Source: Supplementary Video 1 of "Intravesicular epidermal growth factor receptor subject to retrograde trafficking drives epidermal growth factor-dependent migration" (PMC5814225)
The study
The authors ask how the mucin MUC1 affects where the EGF receptor (EGFR) goes inside cultured human breast cancer cells after EGF is added, using MUC1 knockdown, trafficking inhibitors, fixed-cell staining and live imaging.

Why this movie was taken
It is the live-imaging test of EGFR position relative to lysosomes in cells with MUC1 knocked down. MDA-MB-468 cells were transfected with EGFR-GFP (green) and given MUC1-specific siRNA. They were loaded with Lysotracker Red (red, acidic compartments/lysosomes), treated with 20 ng/mL EGF for 10 min, then kept in DMSO, the vehicle control for an inhibitor used in other cells. Overlap of green and red appears yellow. Single merged panel, live confocal, 63x objective, 37°C. The video covers 10–90 min after EGF; the methods state one image every 5 min, but the file has about 41 distinct frames, so the exact interval is uncertain. No clock or scale bar is known for the movie.

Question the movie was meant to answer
In MUC1-knockdown cells given EGF, where is EGFR-GFP over time, and how does its position relate to that of the lysosomes?

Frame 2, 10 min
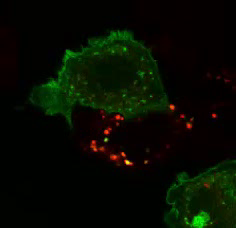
These are MDA-MB-468 breast cancer cells, a line with very high native EGFR, and two of them visibly express EGFR-GFP. EGF binding normally activates EGFR at the plasma membrane and drives it into early endosomes within minutes. From there it either recycles to the surface or is sorted into multivesicular bodies that fuse with acidic lysosomes, where receptor and signal are destroyed. MUC1 is known to bind EGFR and has been linked to reduced degradation, so the experiment asks which route the receptor takes when MUC1 is depleted. The knockdown itself cannot be seen here.

Ten minutes after EGF, the receptor is split between surface and interior. EGFR-GFP still lines the upper cell's edge, with its spiky, ruffled protrusions, while scattered puncta around the unlabelled nucleus are probably early endosomes filled by recent uptake. The lower cell also holds a dense mass beside its nucleus, which could be pooled endosomes or newly made receptor in the Golgi; its clearest Lysotracker patch lies across the nucleus from this mass.

Most bright Lysotracker compartments lie in a neighbour with little or no surface EGFR-GFP. Several of its spots are already mixed and one beside its nucleus is dominated by EGFR-GFP-channel signal, so Lysotracker bleed-through is not the only source; autofluorescence or weak EGFR-GFP expression could contribute. The upper cell has only a dim Lysotracker haze around its nucleus. A few of its EGFR puncta carry weak mixed signal but most do not, so little receptor appears to have reached acidic compartments yet.

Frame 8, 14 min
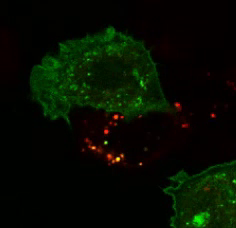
The upper cell appears to be gathering internalised EGFR into larger endosomes while it spreads. Its puncta are now brighter and more clustered, notably in elongated groups beside the nucleus and in a patch between the nucleus and the protruding side. The strong EGFR-GFP rim on its spiky edge has weakened. Continued uptake followed by endosome fusion would explain both changes, although a small focus shift could also alter spot brightness. The lower cell also shows brighter peripheral puncta, and its mass beside the nucleus persists.

The upper cell's narrow side protrusion has broadened into a lamella-like sheet, and the lower cell's rounded edge folds have become pointed. Such remodelling fits EGF-driven Rac and actin activity, but there is no untreated cell for comparison.

Lysosomes in the neighbour have shifted position, as expected from transport along microtubules. In the expressing cells, the enlarged EGFR puncta still lack clear Lysotracker signal, so they are probably early or recycling endosomes rather than lysosomes.

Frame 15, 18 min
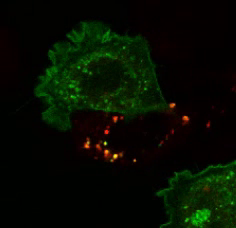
The upper cell is turning its lamella into active ruffles, while internalised EGFR stays mostly outside clear Lysotracker compartments. The smooth protruding sheet has broken into folded lobes around the free edge; the flank has drawn back slightly while new lobes push out above it and beside the neighbour. The straight opposite edge stays quiet, so protrusion is polarised. Local Rac-driven actin assembly, perhaps sustained by EGFR signalling, would produce this.

EGFR-bearing endosomes have redistributed, with more along the nuclear margin and a tighter group facing the ruffles. The elongated groups on the nucleus's far side have dispersed into single puncta, so they were probably loose vesicle clusters, weakening my fusion reading, though focus may contribute. The lower cell's mass has become broader and mottled, suggesting many packed vesicles or tubules, either recycling endosomes or Golgi. Its faint Lysotracker patch remains separate. More of the neighbour's lysosomes show mixed signal, still ambiguous without visible surface EGFR-GFP.

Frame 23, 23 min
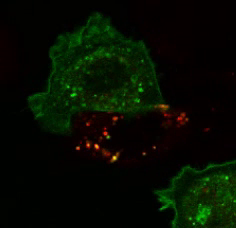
The upper cell has reached its broadest spread so far, about 17% more area than at 10 min, and is consolidating its ruffling front into two protrusions. The flank between them has pulled in to a smooth concave edge, while one lobe has extended to a point and the other has spread farther outward beside the neighbour. Rac-driven actin assembly probably persists at these two sites while contractile tension straightens the flank. The lower cell has exchanged its blunt folds for a fan of spikes.

The group of EGFR endosomes behind the old ruffles has thinned, leaving fewer distinct puncta there, while larger puncta now stand on the nucleus's far side. Transport and fusion could both contribute, but so could vesicles leaving the focal plane. These puncta still lack clear Lysotracker signal, so lysosomal delivery is not evident. The lower cell's mass has become smaller and more open, consistent with a dynamic tubulovesicular compartment, and the separate Lysotracker patch across the nucleus has dimmed.

The neighbour's lysosomes have regrouped. The spot dominated by EGFR-GFP-channel signal, there since 10 min, persists beside a Lysotracker spot, again arguing against Lysotracker bleed-through as its only source; autofluorescence or weak EGFR-GFP expression remains possible.

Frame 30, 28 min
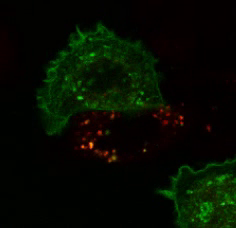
The upper cell is dismantling its two-lobed front, so that arrangement was short-lived. The apical lobe has drawn back to short spikes, and the lobe beside the neighbour has narrowed and lost its outward tip but still reaches past that cell's corner. The concave flank between them has filled outward into a rounded margin fringed with short spikes and folds. A line of EGFR-GFP persists near the old flank edge, probably a membrane fold behind newly extended membrane. Actin assembly has therefore probably shifted toward the flank, with contraction or lost adhesion withdrawing the apical lobe. The lower cell's fan of spikes has likewise reduced to one main spike.

Endosomes have rearranged too: the row along the upper nuclear margin has broken into fewer, elongated clusters, and the lower cell has gained a patch nearer its free edge. Its mass beside the nucleus now opens into loops around dark centres, supporting a tubulovesicular compartment without settling endosome versus Golgi. EGFR clusters still lack clear Lysotracker signal, so bulk lysosomal delivery is not evident. The lower cell's own Lysotracker patch can no longer be made out, through dye fading or movement out of plane, so newly formed or weakly acidic late endosomes could now be missed more easily.

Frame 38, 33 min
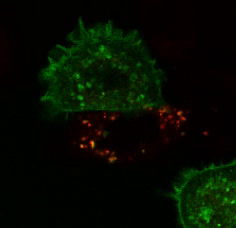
The upper cell is ruffling along most of its free edge, so protrusion is less concentrated on one side. Its lobe beside the neighbour has lost its sharp outline, but a faint haze and a thin strand remain there; the lobe has probably lifted or fallen out of focus at least in part, with the strand a possible retraction fibre. Folds and spikes elsewhere indicate continuing actin assembly. The lower cell's long spike and edge folds have also turned hazy outside a sharp membrane line, as expected if the optical section now lies above thin protrusions.

Internalised EGFR now fills several rounder, larger puncta beside the upper cell's nucleus, consistent with endosome fusion or maturation, though softer focus could enlarge them. The lower cell's mass no longer shows clear loops, and smaller puncta surround it. These compartments still lack obvious Lysotracker signal. In the neighbour, one bright mixed spot now shows the two signals side by side, suggesting adjacent compartments or movement between channel scans rather than one uniformly mixed lysosome.

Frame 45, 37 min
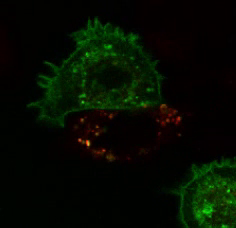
The upper cell again shows a sharp, broad lamella beside the neighbour, reaching around that cell's corner with pointed tips and several spikes. Renewed actin-driven protrusion could contribute, but haze occupied part of this site at 33 min and the nucleus and membrane are now sharper, so some of the lamella has probably just returned to focus. The flank above it has smoothed while ruffles persist at the cell's apex, so protrusion is again concentrated at separate sites.

The large, round EGFR puncta now give way to smaller, sharper ones lining the nuclear margin, which weakens my fusion or maturation reading. In the lower cell, the mass beside the nucleus is brighter and has a second clump alongside, consistent with endosomes gathering or a plane change.

EGFR puncta still show no clear Lysotracker overlap. In the neighbour, the paired signals shifted slightly together, while other mixed spots are not displaced the same way, so closely apposed compartments fit better than misaligned channels or chance movement between scans.

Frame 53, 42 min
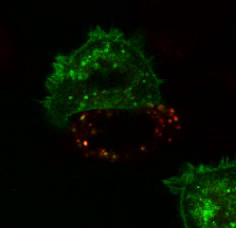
The upper cell has shifted its ruffling to the flank, where dense folds replace the long curved spikes, while its apex and much of the lamella beside the neighbour have drawn back. The lamella's corner remains as haze, so part of it has probably lifted out of focus rather than retracted. Actin assembly, probably Rac-driven, still seems to switch sites within minutes instead of sustaining one front. The lower cell has likewise turned its thin spike into a broader, folded point.

EGFR endosomes now gather in bright clusters between the nucleus and the active flank, and the row along the nuclear margin has broken up. This could reflect transport toward the ruffles or fresh uptake there, but the nucleus's altered outline suggests a different optical section. These clusters still lack clear Lysotracker signal.

In the neighbour, the paired signals now largely coincide in one spot, which favours moving, touching or merging compartments, though their identity remains uncertain.

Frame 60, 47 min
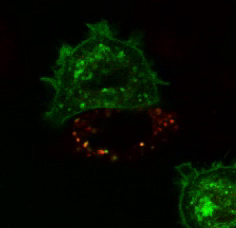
The upper cell has pulled its dense flank folds into a thinner fringe with one long, curved spike, while its apical ruffles have gathered into a pointed lobe. The usually quiet opposite edge now carries a longer spike. Individual protrusions therefore remain short-lived, probably as local actin assembly turns over, although the corner beside the neighbour keeps a soft-edged extension.

The EGFR endosomes near the flank have not dispersed with its ruffles. They form irregular and hooked clusters close to the nucleus, which weakens my suggestion that they were being transported toward active ruffles. They may be endosomes tethered together or tubular recycling membranes. The lower cell's mass has become compact and brighter, consistent with vesicles gathering near the nucleus, although a plane change could contribute. Neither cell shows clear EGFR-Lysotracker overlap, but this cannot exclude delivery followed by loss of GFP, which is quenched at lysosomal pH (PMC11864615).

In the neighbour, side-by-side signals and a bright coincident spot occur together, so its compartments probably differ in content or contact.

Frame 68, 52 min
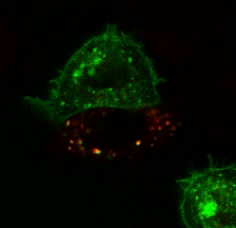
The upper cell is pushing out again at the corner beside its neighbour, where a broad lamella now tapers to a long point, while its flank fringe flattens and its apical lobe shrinks to a blunt stub. Individual extensions are short-lived, but this corner has been used repeatedly since the side protrusion seen at 10 min. It may be a favoured site for adhesion and Rac-driven actin assembly, although the lamella's soft outline suggests part of it lies out of focus.

EGFR endosomes remain beside the nucleus as the flank quiets. The hooked cluster has given way to rounder patches, favouring a changing group of vesicles over one stable tubule. The lower cell's mass is again denser and rounder, so continued gathering of recycling endosomes near the centrosome is plausible, but Golgi receptor remains possible. Neither cell shows clear EGFR-Lysotracker overlap.

In the neighbour, the side-by-side signals now partly overlap, consistent with moving, touching or merging compartments.

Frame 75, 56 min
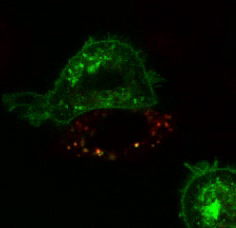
The upper cell is extending its favoured corner much farther, strengthening the case for repeated, probably Rac-driven actin assembly there. The single point has become two folded lobes reaching beyond the neighbour, with a distinct EGFR-GFP line across their base, so part of this extension is probably ruffled membrane. Its apical stub has flattened, while the opposite edge has sprouted a fan of spikes.

EGFR in the lower cell now lies mostly in loops and an arc joining its dense mass, leaving a clearer zone beneath the membrane. Inward endosome transport could produce this, but the smoother cell outline also fits a different optical section. Loop-like membranes have reappeared, so the mass is not simply compacting. In the upper cell, rounded patches have become finer clusters beside the nucleus, still without clear Lysotracker overlap.

In the neighbour, the partly overlapping signals are more separate again, favouring transient contact over complete merging, although another bright spot remains mixed.

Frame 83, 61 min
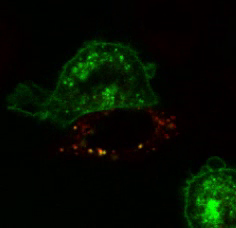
The upper cell has regrouped its internalised EGFR into distinct clusters on both sides of the nucleus. The diffuse, mesh-like signal facing the neighbour has given way to a compact cluster of small puncta, while the far-side clusters have become rounder puncta. Transport toward a shared microtubule-organising site could gather vesicles this way, but a different optical section could also reveal the group. These clusters still lack clear Lysotracker overlap, so bulk delivery to acidic compartments remains unseen an hour after EGF.

The favoured corner has not advanced further; its two lobes now form one broad, hazy sheet with a sharp lower margin, consistent with ruffle remodelling. The opposite edge's spikes have become a small folded lobe. The lower cell has replaced its spikes with a rounded, EGFR-lined protrusion, either a pressure-driven bleb or a curved ruffle. Its arc has dispersed into scattered signal nearer the membrane, weakening my inward-transport reading.

The neighbour's paired signals remain adjacent and partly mixed, so merging is still unresolved.

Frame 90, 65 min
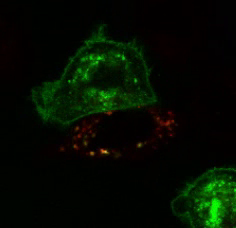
The upper cell has retracted the far tip of its favoured corner but filled the notch behind it, turning a long, narrow extension into a shorter, broader lamella. Its EGFR-GFP-rich, folded rim fits ruffles sweeping back over the sheet, where lamella that fails to adhere is commonly recycled. Actin assembly, probably Rac-driven, continues elsewhere: the apex has raised a pointed ruffle, while the opposite edge has lost its folded lobe.

EGFR endosomes have spread again. The far-side round puncta are now finer rows along the nuclear margin, and the compact cluster facing the neighbour is a broader patch, weakening my shared-gathering reading, though a plane change could contribute. They still lack clear Lysotracker overlap.

The lower cell has lost its rounded protrusion and shows another on its flank; this quick turnover favours blebs without excluding curved ruffles. Its EGFR mass has narrowed into a bar.

In the neighbour, the paired signals now form one elongated mixed spot, again consistent with contact or merging.

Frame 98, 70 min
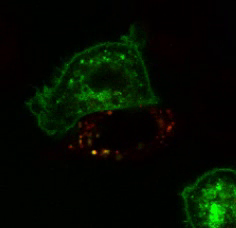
The upper cell is extending its favoured corner again, so the retraction at 65 min was a pause in a repeated protrusion cycle. A rounded, EGFR-lined lobe now reaches farther past the neighbour's corner, with folds and a looped tip above it; renewed actin assembly, probably Rac-driven, would explain this. The flank has filled out into a smoother edge, and ruffling at the apex has shifted to the opposite corner.

EGFR endosomes on the nucleus's far side have separated from bright clusters into discrete puncta, while the patch facing the neighbour is now mesh-like with a small loop. This fits dispersal plus tubular recycling endosomes or Golgi, although the nucleus's changed outline suggests a different optical section. One short structure in this mesh has a faint mixed tint, but it is no stronger than the weakly mixed puncta at 10 min and does not show new lysosomal delivery.

The lower cell's rounded protrusion has collapsed to a blunt corner, again favouring a bleb. In the neighbour, the elongated mixed spot has dimmed beside a brighter, compact one, leaving merging unresolved.

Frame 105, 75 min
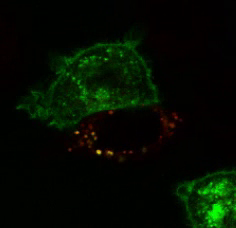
The upper cell has lined up EGFR endosomes in a chain running from a newly ruffling shoulder on its flank toward the nucleus. Such a row suggests vesicles on a shared microtubule track, but one frame cannot show whether receptor is moving inward or recycling outward, and the chain could instead follow the border between thick cell body and thin lamella. Opposite its inner end, the loop-bearing mesh has become a rounded cluster, again fitting a changeable endosomal or Golgi compartment. The faint mixed structure at 70 min is no longer evident, so it does not support lysosomal delivery.

The favoured corner has crumpled from a smooth lobe into folds, one reaching farther outward while the margin beside the neighbour draws back, as expected of ruffling lamella. The lower cell's blunt corner has ballooned into an EGFR-lined ring, another bleb-like protrusion or curved ruffle, and its inner patches have brightened.

In the neighbour, the elongated mixed spot now looks like a doublet, favouring contact over complete merging.

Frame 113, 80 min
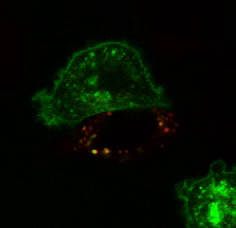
The upper cell is drawing in its favoured corner: the long folded lobes have shortened into a compact, fringed sheet, as when poorly adhered ruffles sweep back toward the cell body. The ruffling shoulder on its flank has flattened, while the opposite corner pushes a thin point along the neighbour beneath a small ruffle, so actin-driven protrusion has probably switched sites again.

The chain of EGFR endosomes has broken up with that shoulder, leaving scattered puncta and a larger patch beside the nucleus. It was therefore short-lived; inward transport could have fed the patch, but a different optical section could also explain the change. The mesh-like cluster near the neighbour persists; its faint Lysotracker tint, relative to EGFR-GFP, is no stronger than at 65 min and weaker than in the first half hour, so it is not a sign of growing delivery.

The lower cell's ring has collapsed into a ragged corner while another has appeared on its upper edge, favouring blebs, though curved ruffles remain possible. Its EGFR mass has again narrowed into a bar.

In the neighbour, some lysosomes have regrouped nearer the nucleus, and mixed spots now also lie at the opposite end. Its Lysotracker signal has fallen much more than its EGFR-GFP-channel signal since 10 min, so spots can look more mixed without gaining receptor.

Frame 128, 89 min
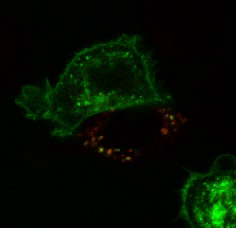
The upper cell is re-extending its favoured corner, so this site has been extended repeatedly throughout the movie. The compact sheet first unfolded into lobes, then pushed out a broad, thin flap well beyond the cell body, with a separate foot beside the neighbour. Fresh ruffles at the apex and fine spikes on the opposite edge show that protrusion, probably Rac- and actin-driven, also continues elsewhere.

EGFR on the nucleus's far side has become a fine row along its margin, while the mesh has shed or revealed bright puncta at its corner-facing end; its earlier Lysotracker tint has not grown. At the movie's end, EGFR-GFP remains at the surface and near the nucleus without clear lysosomal overlap. This fits retention or recycling but does not establish either: the expressing cells show little Lysotracker, the neighbour's Lysotracker has faded to about half its starting level, and acid-quenched GFP could hide delivery.

The lower cell's ring collapsed and a larger one swelled nearby, again bleb-like. In the neighbour, one spot is streaked along the scan, suggesting vesicle movement during imaging, which could separate the two signals.

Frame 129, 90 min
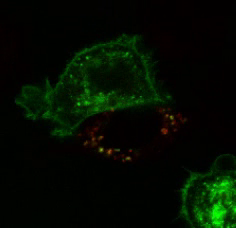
The cells show no visible change from 89 min: the corner flap, the fine spikes on the opposite edge, the bleb-like ring and every EGFR punctum match. Even the streaked spot in the neighbour, which a moving vesicle should not leave twice, is the same. This is therefore almost certainly one scan shown again, and it says nothing about whether endosomes or protrusions have paused.

The last distinct scan leaves EGFR-GFP at the surface and in clusters near the nucleus, without clear Lysotracker overlap in the expressing cells. These cells show so few Lysotracker compartments that missing overlap is weak evidence, and the movie tracks receptor position rather than its route. The neighbour's mixed spots remain unresolved. Without a MUC1-expressing cell for comparison, neither this distribution nor the repeated ruffling can be attributed to the knockdown from this movie alone.

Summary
EGF normally drives EGFR from the plasma membrane into endosomes, which recycle it or deliver it to acidic lysosomes. At 10 min, EGFR-GFP lined the spiky edge of the upper cell and filled scattered puncta, probably early endosomes, while the lower cell held a dense mass beside its nucleus. The upper cell's rim weakened by 14 min, but surface signal persisted to the end. Its puncta repeatedly clustered and dispersed; the brightest clusters came at about 56–65 min, then dimmed almost to the starting level, leaving a mesh-like patch facing the neighbour. The lower cell's mass opened into loops at 28 min, was compact at 52 min, and lay among much broader bright signal by 90 min; its visible EGFR-GFP total rose by about a third as its outline shrank. Recycling endosomes or Golgi could explain these compartments. Cell rounding or a higher optical section probably contributed, since protrusions of both cells turned hazy outside a sharp membrane from 33 min. Scans lie almost 5 min apart, so single vesicles cannot be followed.

The upper cell spread until 23 min, covering about 17% more area than at 10 min, then narrowed. It kept ruffling, repeatedly re-extending one corner (52–56, 70 and 89 min), probably through Rac-driven actin assembly. Bleb-like rings appeared on the lower cell from about 61 min. Lysosomes moved mainly in the weakly labelled neighbour.

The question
The movie answers this partly. Position is fairly clear: in both expressing cells, EGFR-GFP stayed at the surface and in puncta or clusters near the nucleus throughout. A few upper-cell puncta were weakly mixed at 10 min, but Lysotracker signal at EGFR puncta did not rise afterwards. The lower cell's clear Lysotracker patch, visible from 10 to 23 min, lay across the nucleus from its EGFR mass.

The relation to lysosomes is weakly tested: these cells show few Lysotracker compartments, the neighbour's Lysotracker fell by about half during the movie, and acid quenches GFP (PMC11864615). The video's caption says EGFR traffics to the lysosome without MUC1. The clearest mixed spots that could support this lie in the neighbour, which lacks clear surface EGFR-GFP and had them from the first scan, so no arrival is seen. Knockdown is not visible and no MUC1-expressing cell is present, so no effect can be assigned to MUC1.

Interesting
First, the two EGFR-GFP cells show little Lysotracker signal while their neighbour shows plenty. Receptor expression or transfection might alter lysosome number or acidity, but focal height or cell-to-cell variation could explain it. Confidence is low with three cells. Z-stacks, LAMP1 staining and ratiometric pH measurements across many cells, with a GFP-only control, would test this.

Second, the neighbour's spots look more mixed with time because Lysotracker fell by about half while the EGFR-GFP-channel signal fell by only about a fifth. Bleaching during repeated imaging is a known cause of Lysotracker loss (PMC9618187). The mixed signal did not need new receptor, and one spot was dominated by the EGFR-GFP channel at 10 min. Its source could be weak EGFR-GFP expression, uptake of EGFR-containing material, autofluorescence, or photoconverted Lysotracker Red (PMC9618187), although there was no sustained rise to show the last. Untransfected cells, with and without dye and at varied laser exposure, would separate these.

Third, the upper cell's corner beside the neighbour repeatedly extends without lasting advance. Contact or local adhesion might favour protrusion there. The recurrence is clear; the cause is speculative. Isolated and paired cells imaged with actin, paxillin and Rac reporters, with and without EGF, would test it.

